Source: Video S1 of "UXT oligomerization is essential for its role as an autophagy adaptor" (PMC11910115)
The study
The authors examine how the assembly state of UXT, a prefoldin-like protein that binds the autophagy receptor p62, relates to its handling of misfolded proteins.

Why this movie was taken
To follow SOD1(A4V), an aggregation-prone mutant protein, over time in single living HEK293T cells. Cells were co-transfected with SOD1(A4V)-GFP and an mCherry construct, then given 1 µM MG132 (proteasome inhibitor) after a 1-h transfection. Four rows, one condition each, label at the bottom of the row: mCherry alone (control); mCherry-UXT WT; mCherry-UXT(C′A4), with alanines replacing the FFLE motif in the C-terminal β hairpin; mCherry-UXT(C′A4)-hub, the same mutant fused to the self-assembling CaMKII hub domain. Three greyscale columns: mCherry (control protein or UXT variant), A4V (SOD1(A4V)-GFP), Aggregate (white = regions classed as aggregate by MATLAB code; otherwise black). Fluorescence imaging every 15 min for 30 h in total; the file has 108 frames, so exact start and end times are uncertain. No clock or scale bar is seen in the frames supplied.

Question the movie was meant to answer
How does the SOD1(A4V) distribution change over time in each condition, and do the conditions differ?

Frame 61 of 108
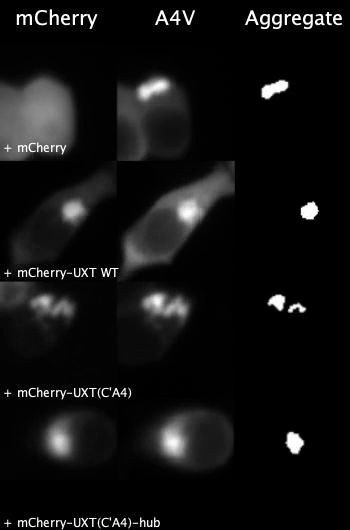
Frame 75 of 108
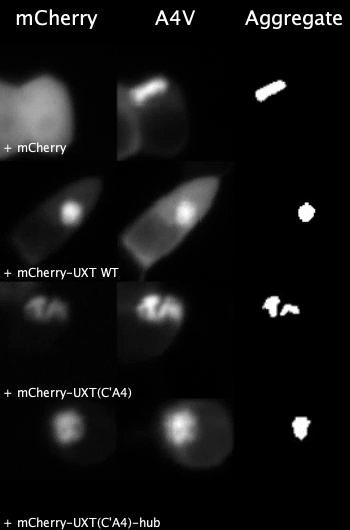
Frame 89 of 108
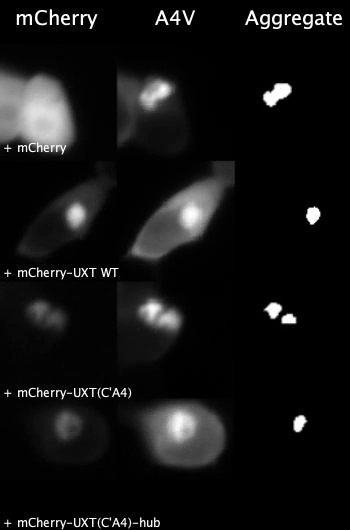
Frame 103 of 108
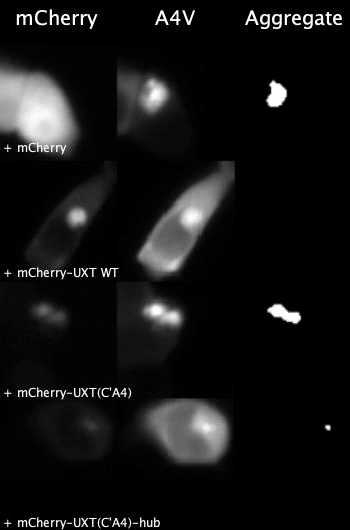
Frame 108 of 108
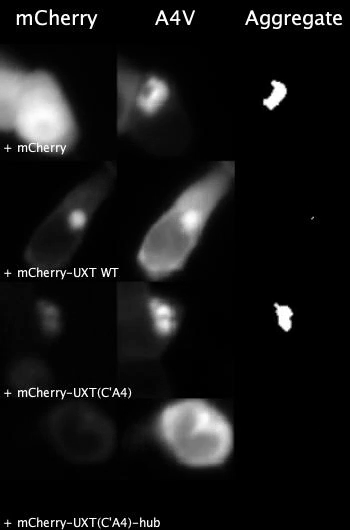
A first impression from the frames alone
An established SOD1(A4V) inclusion is lost within hours despite MG132. The inclusion dominates the cell until about frame 77, then loses contrast in both channels, becomes a bar (98), a faint patch (101-104) and is gone by 108, while the control and UXT(C'A4) inclusions persist. Forced multimerisation by the hub could keep SOD1(A4V) reversible or allow autophagic removal. Per-frame display scaling prevents separating release from degradation.

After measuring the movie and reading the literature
Oligomer-forming UXT cell loses its misfolded-protein clump, as reported
In the single filmed cell carrying the artificially self-assembling UXT, the clump of misfolded SOD1 fades over about eight hours to a faint trace; the paper shows this same cell and reports the clearance, but the cause is not tested in the movie.

What is untested comes first. The movie holds one cell per condition. It has no bafilomycin arm, no hub-only control, no z-stack and no absolute GFP scale, so the cause of the loss cannot be settled here.

What is seen is clear. In the one UXT(C'A4)-hub cell, the inclusion beside the nucleus fades from frame 77 to 108. Its GFP contrast over cytoplasm drops from 5.3 to 1.9, its mCherry from 144 to 31, and the authors' mask from 322 pixels to none. A faint spot remains when the last frames are stretched, so 'gone' is slightly too strong. The single mCherry-only and C'A4 cells keep GFP ratios of 4.0 and 5.0.

GFP is rescaled in every frame but mCherry is not. A ratio within a frame survives rescaling, and mCherry can be followed if its display is linear. The mCherry excess in the hub inclusion falls from 77.8k to 1.1k, while mCherry outside it goes from 45k to 38k and does not rise. The hub protein therefore appears to be removed rather than spread through the cell. This does not prove that SOD1 goes the same way: mCherry excess also halves in the WT and C'A4 cells, which keep GFP inclusions.

The authors' model, autophagic clearance by high-order UXT, remains the best explanation at about even odds. The hub restores LC3 correlation, and in the earlier paper bafilomycin suppresses clearance by wild-type UXT. Several results weaken it. The mean index of 20 hub cells drops only about a third after 22 h, the C'A4 mean also declines late, and the WT mean stays on a plateau. The bulk blot under MG132 shows similar insoluble SOD1 with vector, WT and C'A4. Disaggregation of SOD1 into the cytosol is not excluded.

None of the main finding is new. The text states that the hub restores clearance. Figure 5D shows this very cell at 10, 20 and 28 hours, with the bar-shaped remnant, and Figure 5E plots the group. Loss despite proteasome inhibition is also precedented: HeLa aggresomes clear under permanent inhibitor.

One caution is left. In the single WT cell, the mask is 2 pixels at frame 108 although the inclusion is obvious and keeps 80% of its frame-77 mCherry core. In that cell, mask loss overstates clearance; whether this affects the group curves is untested.

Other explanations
1) Disaggregation with SOD1(A4V) returning to the cytosol (about 0.3). For: relative cytoplasmic GFP rises 40 to 122. Against: rescaling alone predicts such a rise; mCherry outside the inclusion does not rise; WT UXT lowers SOD1 mobility in FRAP, though the hub was not tested. Not excluded for SOD1.
2) Cell-to-cell variation, waning MG132 or falling expression (about 0.15). For: n=1 per condition; C'A4 group mean also declines; HeLa aggresomes clear under permanent inhibitor. Against: control group mean keeps rising and the control and C'A4 cells keep inclusions.
3) Inclusion leaves focus (about 0.05). Against: progressive fading in both channels, lower summed mCherry, cell still sharp. No z-stack; slight cropping at the right edge at 108 (edge mean 7.5).
4) Bleaching: the mCherry control brightens throughout, which argues against it as the sole cause.

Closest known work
PMC11910115 (source, opened by passages): same cell and same claim; nothing left as new about inclusion loss. PMC8007730 (opened by passages): same group; SOD1(A4V)-GFP aggregates disappear in WT-UXT HEK293T cells, bafilomycin suppresses this; differs in no hub and no MG132 stated in that legend. PMC12059050 (opened by passages): HeLa aggresomes clear by p97-dependent piecemeal autophagy, also under permanent MG132; differs in endogenous cargo, no UXT. PMC8597841 (opened by passages): SOD1(A4V) turnover slowed in cells with inclusions; no UXT. What remains beyond print is only my per-cell mCherry measurement and a caution about the mask.

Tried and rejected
Integrated GFP: unusable, per-frame scaling. GFP top80/median with a 20%-of-maximum cell mask: its cell area shifted from about 1,200 to 4,500 px and the ratio rose around frames 81-87, against a smooth decline; replaced by core versus far cytoplasm. Published mean+3SD rule on display pixels: areas did not match the supplied mask, so no claim about the code. mCherry fall as a specific sign of SOD1 clearance: rejected, since WT and C'A4 excess also halves. mmc6 as replicate: no fluorescence.

